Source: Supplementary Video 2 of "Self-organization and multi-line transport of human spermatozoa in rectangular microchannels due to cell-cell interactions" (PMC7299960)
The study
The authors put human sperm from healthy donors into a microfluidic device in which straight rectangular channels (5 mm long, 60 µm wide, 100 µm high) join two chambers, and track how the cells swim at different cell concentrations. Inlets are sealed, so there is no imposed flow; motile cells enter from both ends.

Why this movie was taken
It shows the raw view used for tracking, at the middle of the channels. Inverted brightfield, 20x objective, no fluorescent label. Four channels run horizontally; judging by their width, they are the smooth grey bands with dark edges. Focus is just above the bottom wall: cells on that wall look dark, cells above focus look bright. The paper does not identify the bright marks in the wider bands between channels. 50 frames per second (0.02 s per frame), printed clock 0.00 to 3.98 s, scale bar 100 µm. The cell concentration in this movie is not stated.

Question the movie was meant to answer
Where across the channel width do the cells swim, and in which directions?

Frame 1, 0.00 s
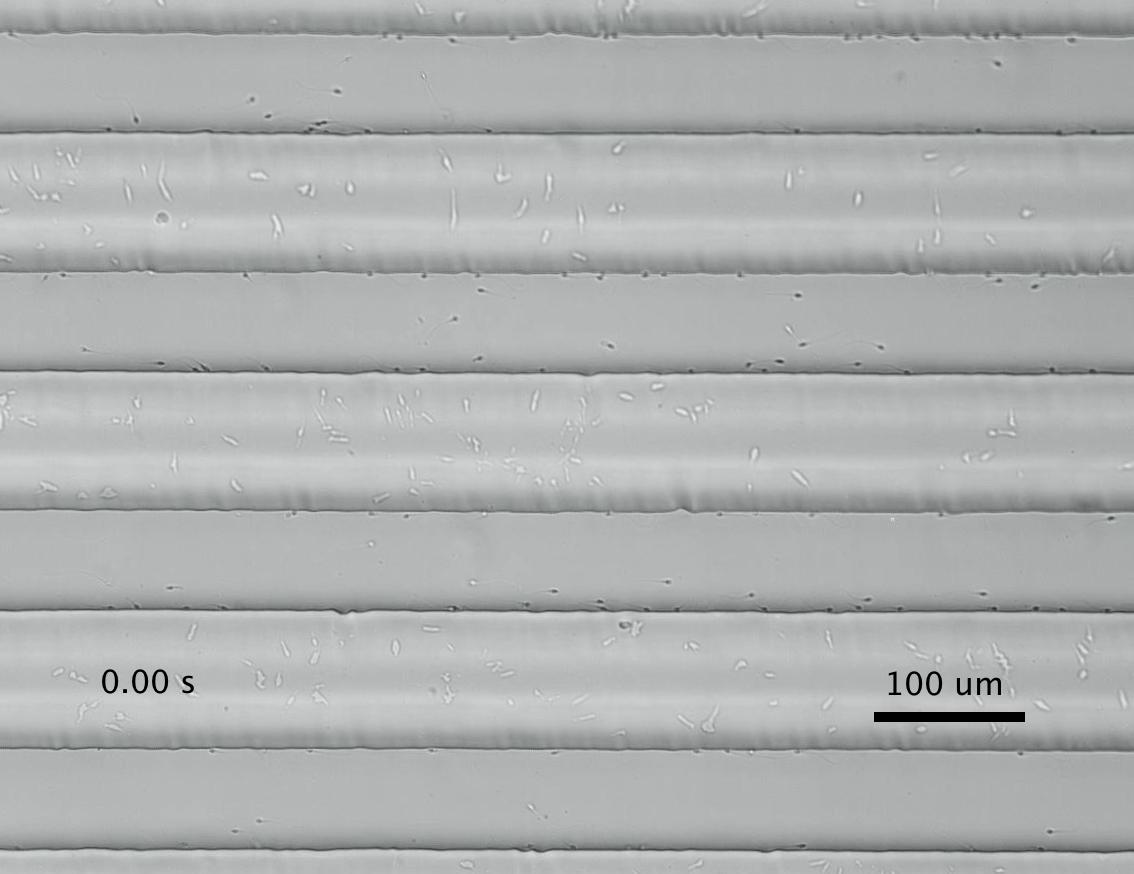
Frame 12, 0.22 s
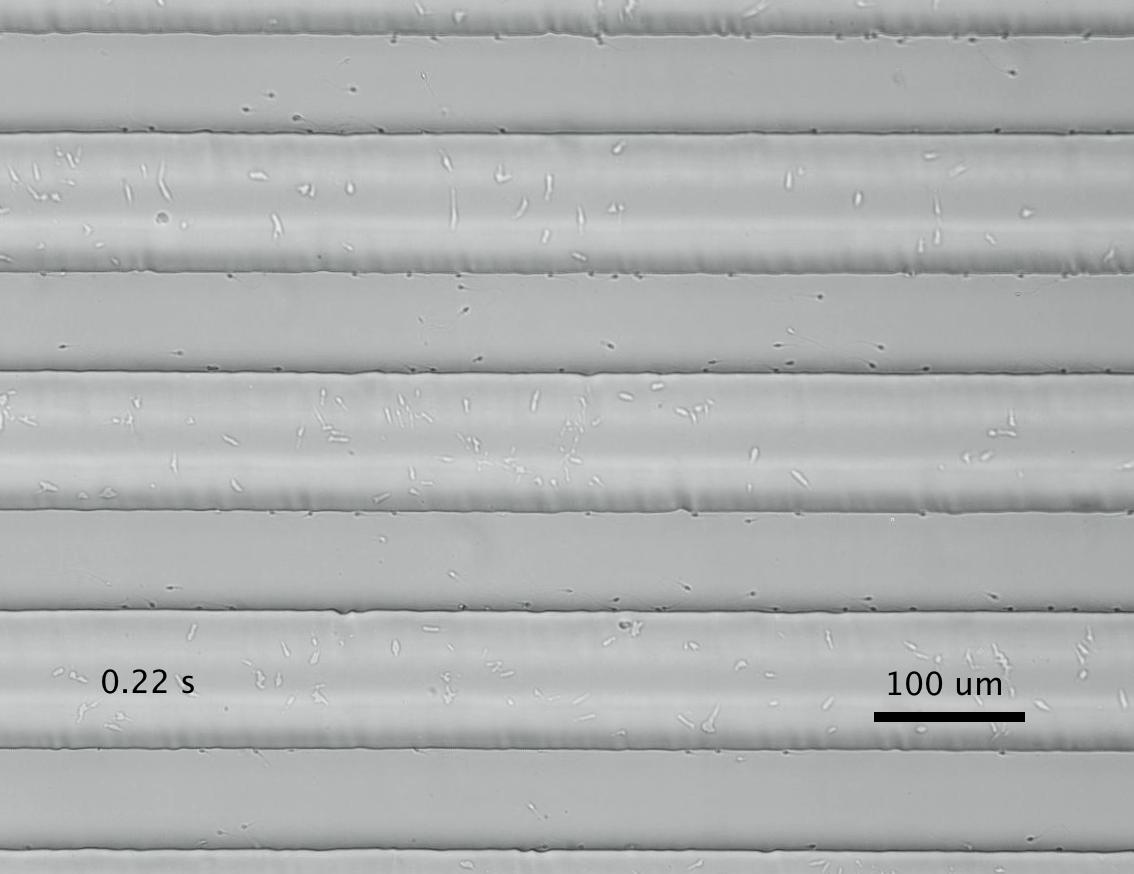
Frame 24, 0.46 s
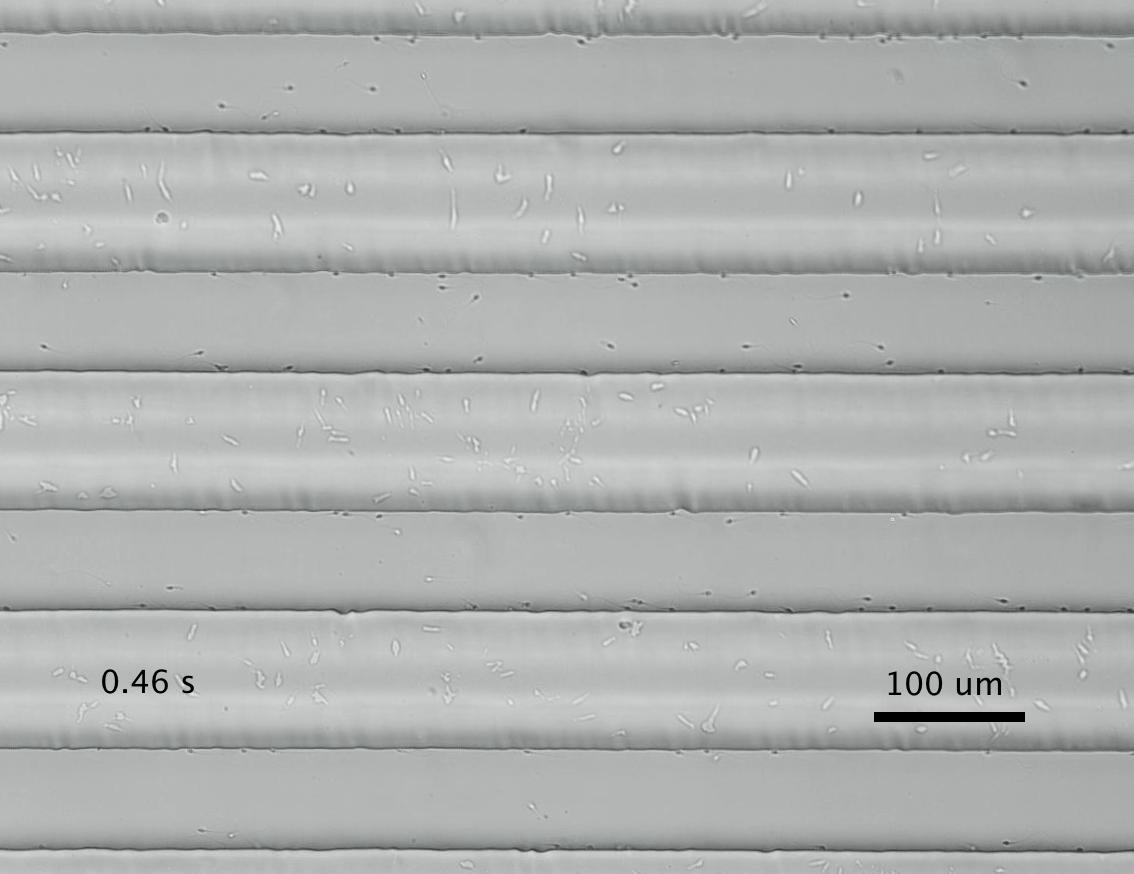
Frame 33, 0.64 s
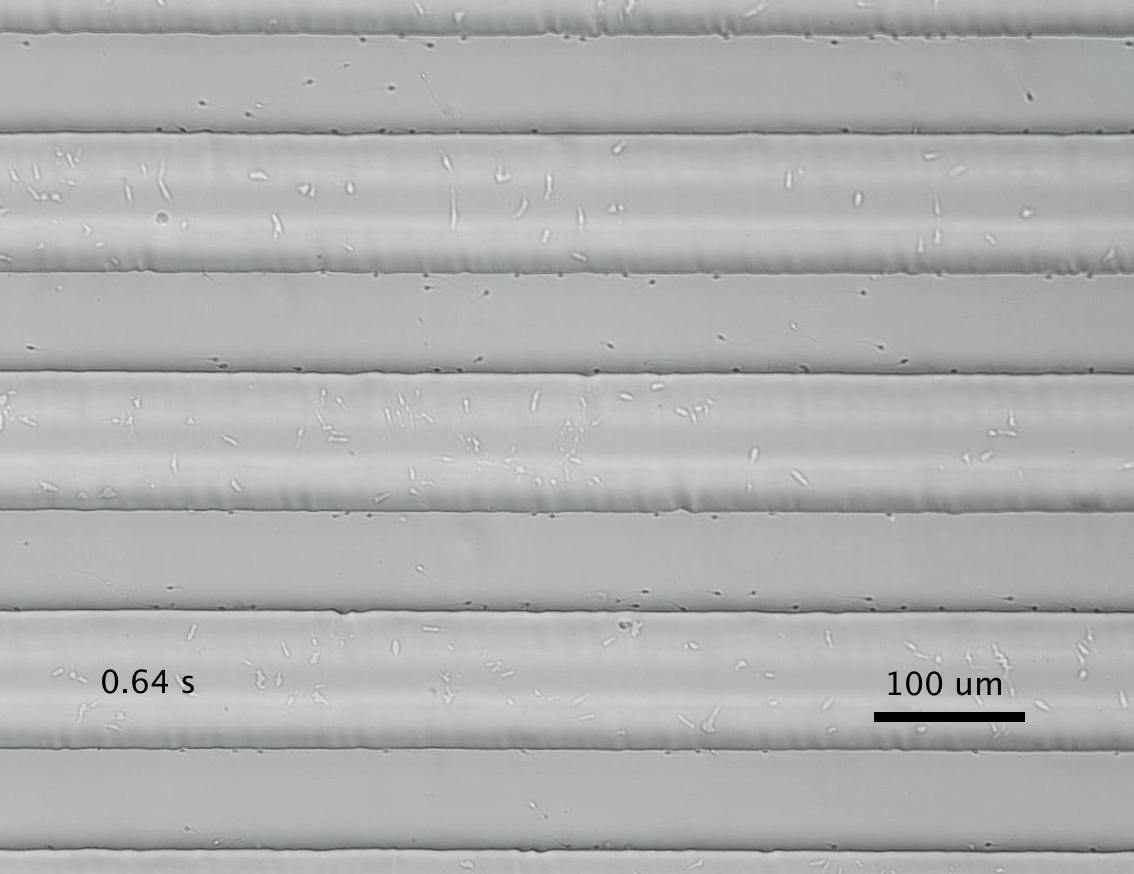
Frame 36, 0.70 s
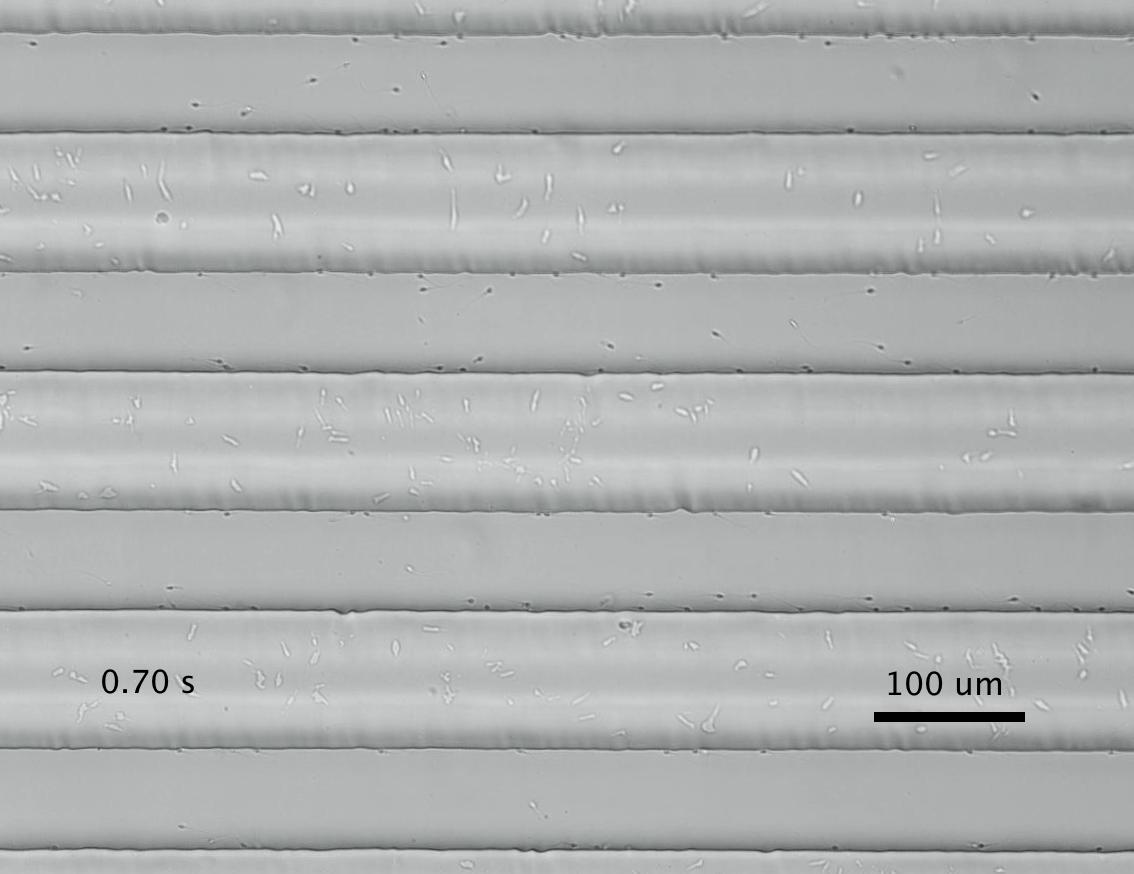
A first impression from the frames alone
Sperm on opposite walls form opposing lanes, each keeping the wall on its right as viewed. At three sampled times upper-wall cells went left rather than right by 37-49 to 7 and lower-wall cells went right by 40-42 to 0-5, with stationary heads alongside and opposing lanes within one channel. The background gives wall swimming and entry from both ends but no left-right rule, which mirror-symmetric swimmers in a symmetric channel should not show. Chiral flagellar beating is known in human sperm; linking it to these lanes is inference. The imaging orientation and an entry bias remain unresolved.

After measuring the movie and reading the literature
Human sperm keep right in narrow channels
In narrow channels, human sperm hugging opposite walls swim mostly in opposite directions, keeping the wall on their right as viewed (79 of 86 wall cells in one frame); a sparse movie does not show it (10 of 20), and the source paper already reports this as its main result.

First, what cannot be tested: the ceiling, head shape, switching between turning forms, and density changed within one preparation. Only one four-second clip exists per density.

Sperm on the floor of these channels keep right. Within 5 um of the walls, 133 of 157 moving tracks had the wall on their right as viewed, with the same sign at eight of eight walls. In single frames it was 79 of 86, 82 of 93 and 90 of 100 cells. Kymographs, which need no tracking, agree, and the image does not drift. The first reader's counts are essentially correct.

A flow, tilt or loading bias along the channel would push both walls of a channel the same way. Here both directions run in the same channel and totals are nearly equal (0.91 left per right).

The rule is looser in the dense movie, 128 of 178 cells in one frame, and fails in one of its four channels (57 of 104 tracks). In the sparse movie it is absent: 10 of 20. That excludes a bias as strong as the main movie's, but not a weak one. So handed beating alone, the first reader's lead, looks incomplete. Against this, the least crowded channel of the main movie, at 0.77 cells per cell length, still has 24 of 28 tracks in order.

I then asked whether cells going the wrong way are lost from the wall. They are: 0.185 departures per second of wall time against 0.028 for cells in the lane (7 and 9 events, p=0.0006), and 0.239 against 0.095 in the dense movie (46 and 51 events, p=9e-6). The sparse movie has only four departures. Free cells turn right more than left (15 to 5; 91 to 59). The unequal loss is seen; that collisions cause it is untested here.

The source paper says this already. It reports that cells prefer the right corner, cites these videos and says left-turners are less stable there. It plots the distribution and its dependence on concentration (Fig 2), opposite velocities at the walls (Fig 3b) and turning of cells that leave (Fig 4). Supplement images could not be shown. The reversed inner lanes it describes were not clear in my tracks.

Enrichment here exceeds the paper's averages, but the clip is short and its channels fail the paper's balance rule.

Verdict: real, strong in this movie, and the headline result of its own paper. Nothing is left as new.

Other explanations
1. Single-cell chirality alone, without collisions (first reader's lead). For: handed rule, right-turn excess, higher loss of against-lane cells, strong lanes in the 0.77 n0 channel. Against: 10 of 20 in the sparse movie, and the paper plots near-zero enrichment at about 0.4 n0. About 20%. A weak low-density bias is not excluded.
2. Recording or sample difference between movies (donor, mix of turning forms) rather than density. For: one clip per density. Against: the paper's 41 experiments show the density trend. About 10%.
3. Entry, tilt or flow bias along the channel. Against: one sign per channel is expected, but opposite walls of the same channel run opposite ways and totals are 0.91 and 1.04; inlets sealed. About 3%. A handed pattern at the chamber mouths is untested.
4. Queue-following that amplifies a small bias. Cannot set the same hand in all channels alone. About 10% as main amplifier; untested.
5. Tracking or display artefact: kymographs agree, same code finds no bias in the sparse movie. <1%. A mirrored or from-below view would rename the hand, not remove the lanes.

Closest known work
Nearest: PMC7299960 (opened, the source): same movies, lanes, hand and crowding dependence. Left as new for this finding: nothing. My wall-departure rates are not given as rates in the text, but they support its stated claim that left-turners are less stable in corners.
PMC13078776 (passages opened): E. coli in lanes swim on the right-hand side because of surface chirality; same rule, but bacteria and no collision sorting in the passages read.
PMC4876399 (passages opened): bull sperm accumulate in microchannel corners; no left-right rule in the passages read.
PMC4031982 (passages opened): human and bull sperm drift sideways under shear because the beat is chiral; needs flow.
DiLuzio 2005 (Nature) known only through citations, not opened.

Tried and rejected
Drift and repeated frames (none). Tracker artefact (a check kymographs agree; no bias in the sparse movie). Entry or tilt bias (left:right totals near 1). Speed difference with v against the lane (42 v 41 um/s: none). Reversed inner lanes of the four-lane pattern: not seen clearly (main: upper half 5 left/7 right, lower half 7/4; dense: 45/41 and 51/46). Lane order in every dense channel: rejected, channel 4 has none (57 of 104). Departure excess in the sparse movie: 3 v 1, inconclusive. Enrichment above the paper's plot: put down to clip choice and unbalanced channels. Supplement images: not viewable.

